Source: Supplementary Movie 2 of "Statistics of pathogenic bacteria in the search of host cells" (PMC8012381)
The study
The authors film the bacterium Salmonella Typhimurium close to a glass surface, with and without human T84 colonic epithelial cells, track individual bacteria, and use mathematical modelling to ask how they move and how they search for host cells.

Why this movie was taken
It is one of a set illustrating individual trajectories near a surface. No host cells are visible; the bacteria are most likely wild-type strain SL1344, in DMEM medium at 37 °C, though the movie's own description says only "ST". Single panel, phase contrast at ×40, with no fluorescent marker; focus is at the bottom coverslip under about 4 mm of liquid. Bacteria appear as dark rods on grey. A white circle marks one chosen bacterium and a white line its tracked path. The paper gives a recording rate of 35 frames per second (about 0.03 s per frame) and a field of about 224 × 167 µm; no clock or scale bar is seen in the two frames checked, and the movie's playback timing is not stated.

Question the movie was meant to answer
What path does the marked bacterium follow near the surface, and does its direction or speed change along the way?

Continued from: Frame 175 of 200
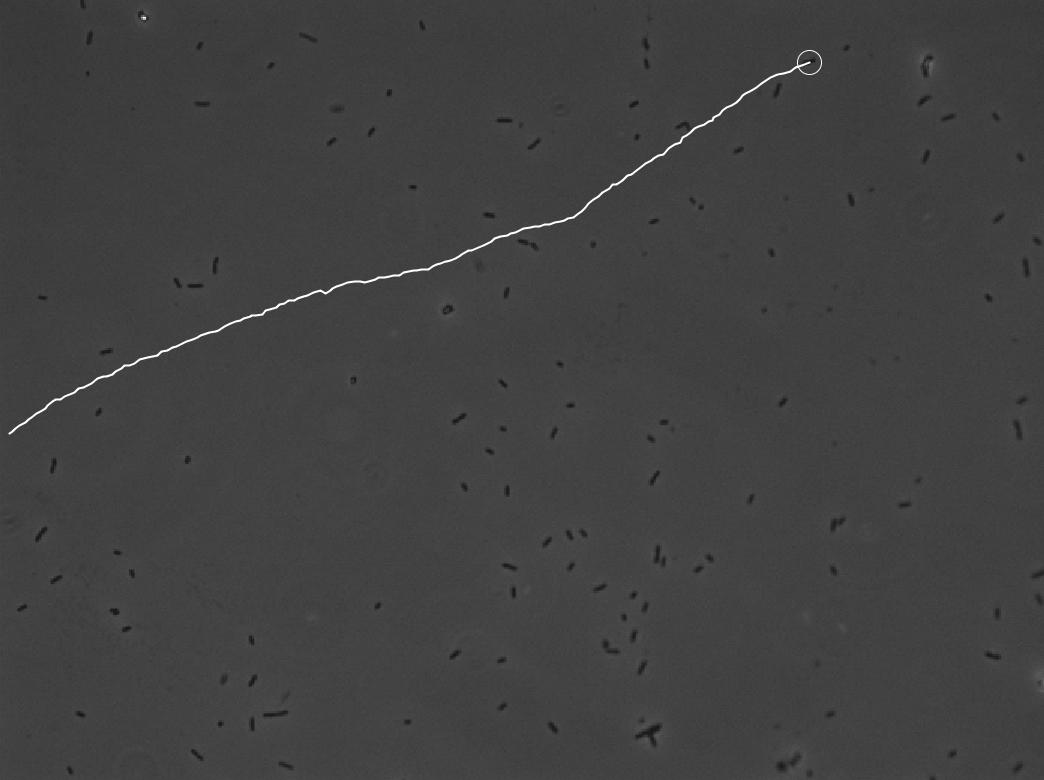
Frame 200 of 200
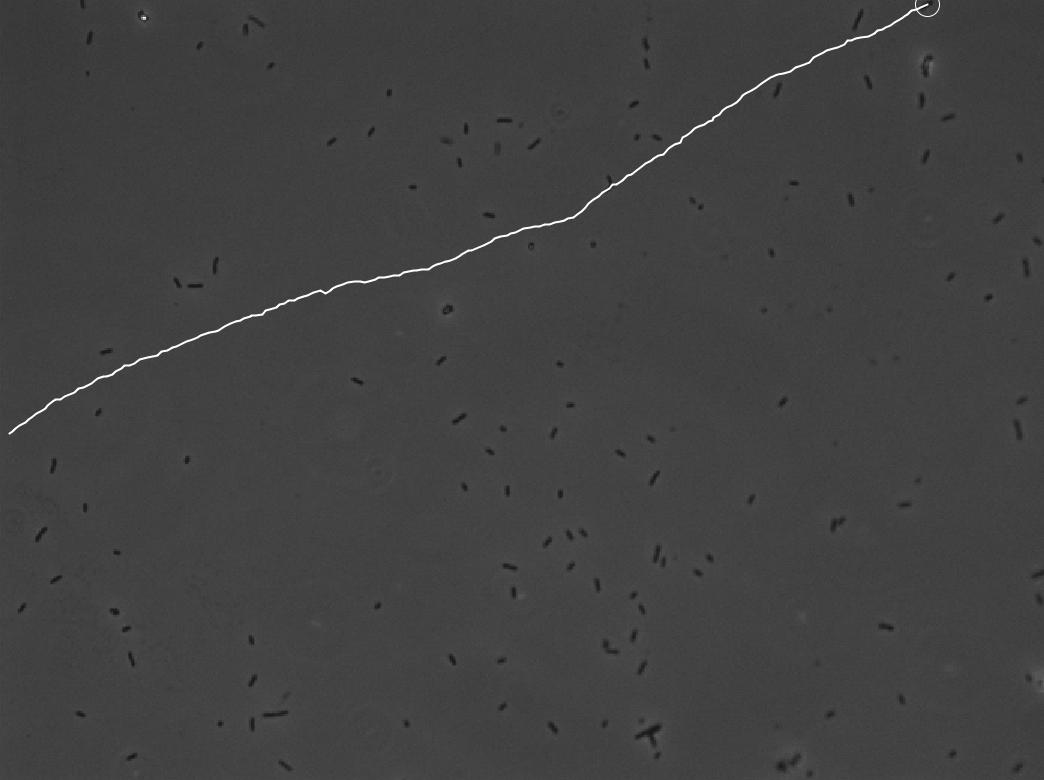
The marked Salmonella swims to the edge of the field without stopping, its flagella still driving it at full pace. It covers about 28 µm in 25 frames, again about 39 µm/s, so the brief faster stretch beside the fixed rod was not kept up. Nor was the shallow course: its heading wavers between about 20° and 27°, then returns to about 30°, so that bend needed no special effect of the rod.

Over the whole movie the cell travels about 217 µm in a straight line in 5.7 s, along a path of about 225 µm. Its speed changed little and only briefly, and its one quick, lasting turn was modest. Probably its bundle never fully came apart. Wall drag was too weak here to close an arc, although most swimmers around it still bend clockwise, many of them tightly. The marked cell may have swum slightly farther from the glass. Such a path carries a bacterium past many potential attachment sites without searching locally.

The tethered rod still flips in place, though it now leans over less and is seen end-on more. The V-shaped doublet crosses behind the marked cell's path and curves away clockwise.

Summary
Salmonella swims by turning a bundle of helical flagella, driven by proton-powered motors that are too fine to see here. The marked cell enters at the field edge already running. It keeps about 36–41 µm/s for 5.7 s, assuming 35 frames per second, and exits after a net 217 µm along a path of about 225 µm. Early on (0–1.1 s) its course drifts clockwise as displayed by about 15°. Near 2.1 s it meets another swimmer, dips and recovers, while the other cell carries on round its own clockwise arc. By 3 s its heading has bent both ways. Near 3.5 s, as it closes to about 4 µm from a second swimmer, it turns by about 20–25° in roughly 0.1 s, then holds that course for some 50 µm. A bend and a brief rise to almost 50 µm/s follow near 4.8 s beside a fixed rod. Small ripples along the track fit body wobble, with some tracking jitter. The other swimmers show what the glass does: 47 of 59 track segments bend clockwise as displayed, and of the 27 tighter than 60 µm radius, 25 are clockwise. One V-shaped doublet makes almost a full loop of about 16 µm radius. Roughly four in five bodies hold their place at the start, probably stuck, idle or debris, and at least two fixed cells keep being turned by their motors. No host cells are present, so no encounter with one is tested.

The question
The marked bacterium follows a long, nearly straight, gently meandering path, with small changes of direction and no lasting change of speed, as the authors' own label "straight motion" says. The movie answers this clearly for this one cell; its partner at frame 74 separates visibly behind it, so the identity holds. Frames 1–39 show the mild early curve, 74–108 bends in both directions, 108–143 the one quick lasting turn, and 143–200 its persistence followed by smaller bends. Interval speeds agree within roughly 10%; the faster and slower early steps are within tracking error, and the short fast stretch near frame 170 may partly be. Why it turned is not settled, because the flagella are unseen. The straight path is not typical of this field, and the authors' companion movies pick out a clockwise and a counterclockwise cell.

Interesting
1. The marked cell turns quickly without visibly slowing, just as it passes behind another swimmer. Contact with that cell's trailing flagella, or their flow, is a good candidate; one or a few of its own motors may instead have switched briefly while the bundle kept pushing. Confidence is low to moderate, from a single event. Fluorescent flagella at high frame rate, compared with a smooth-swimming *cheY* mutant, would test this.

2. This run does not close into a circle, although most neighbours on the same glass bend clockwise. The cell may swim slightly farther from the wall, or reorientation may mask weak curvature. Cell length matters too: in other work single Salmonella circle with a median radius near 39 µm and longer doublets near 96 µm (PMC9325389), so the tightly looping bent doublet here suggests that shape counts as well as length. The contrast is clear, its cause is not. Three-dimensional tracking of height against curvature and length across many cells would distinguish these.

3. Two cells stay put with working motors. A curved rod spins about its midpoint by about 65° per frame, some six turns a second if not undersampled, always in the same sense. It is very probably tethered by a flagellum, and it suggests a motor that rarely switches, which would fit long runs. In other work the invasion regulator HilD promotes smooth swimming in Salmonella (PMC7806825), but whether that operates here is a guess. A second rod beside the marked path stands nearly upright at first, then leans and flips between upright and tilted, and is probably held near one pole. Whether such tethering is a step toward firmer attachment is also a guess. Longer recordings, with flagella-less or paralysed-motor mutants and labelled adhesins, would test both.

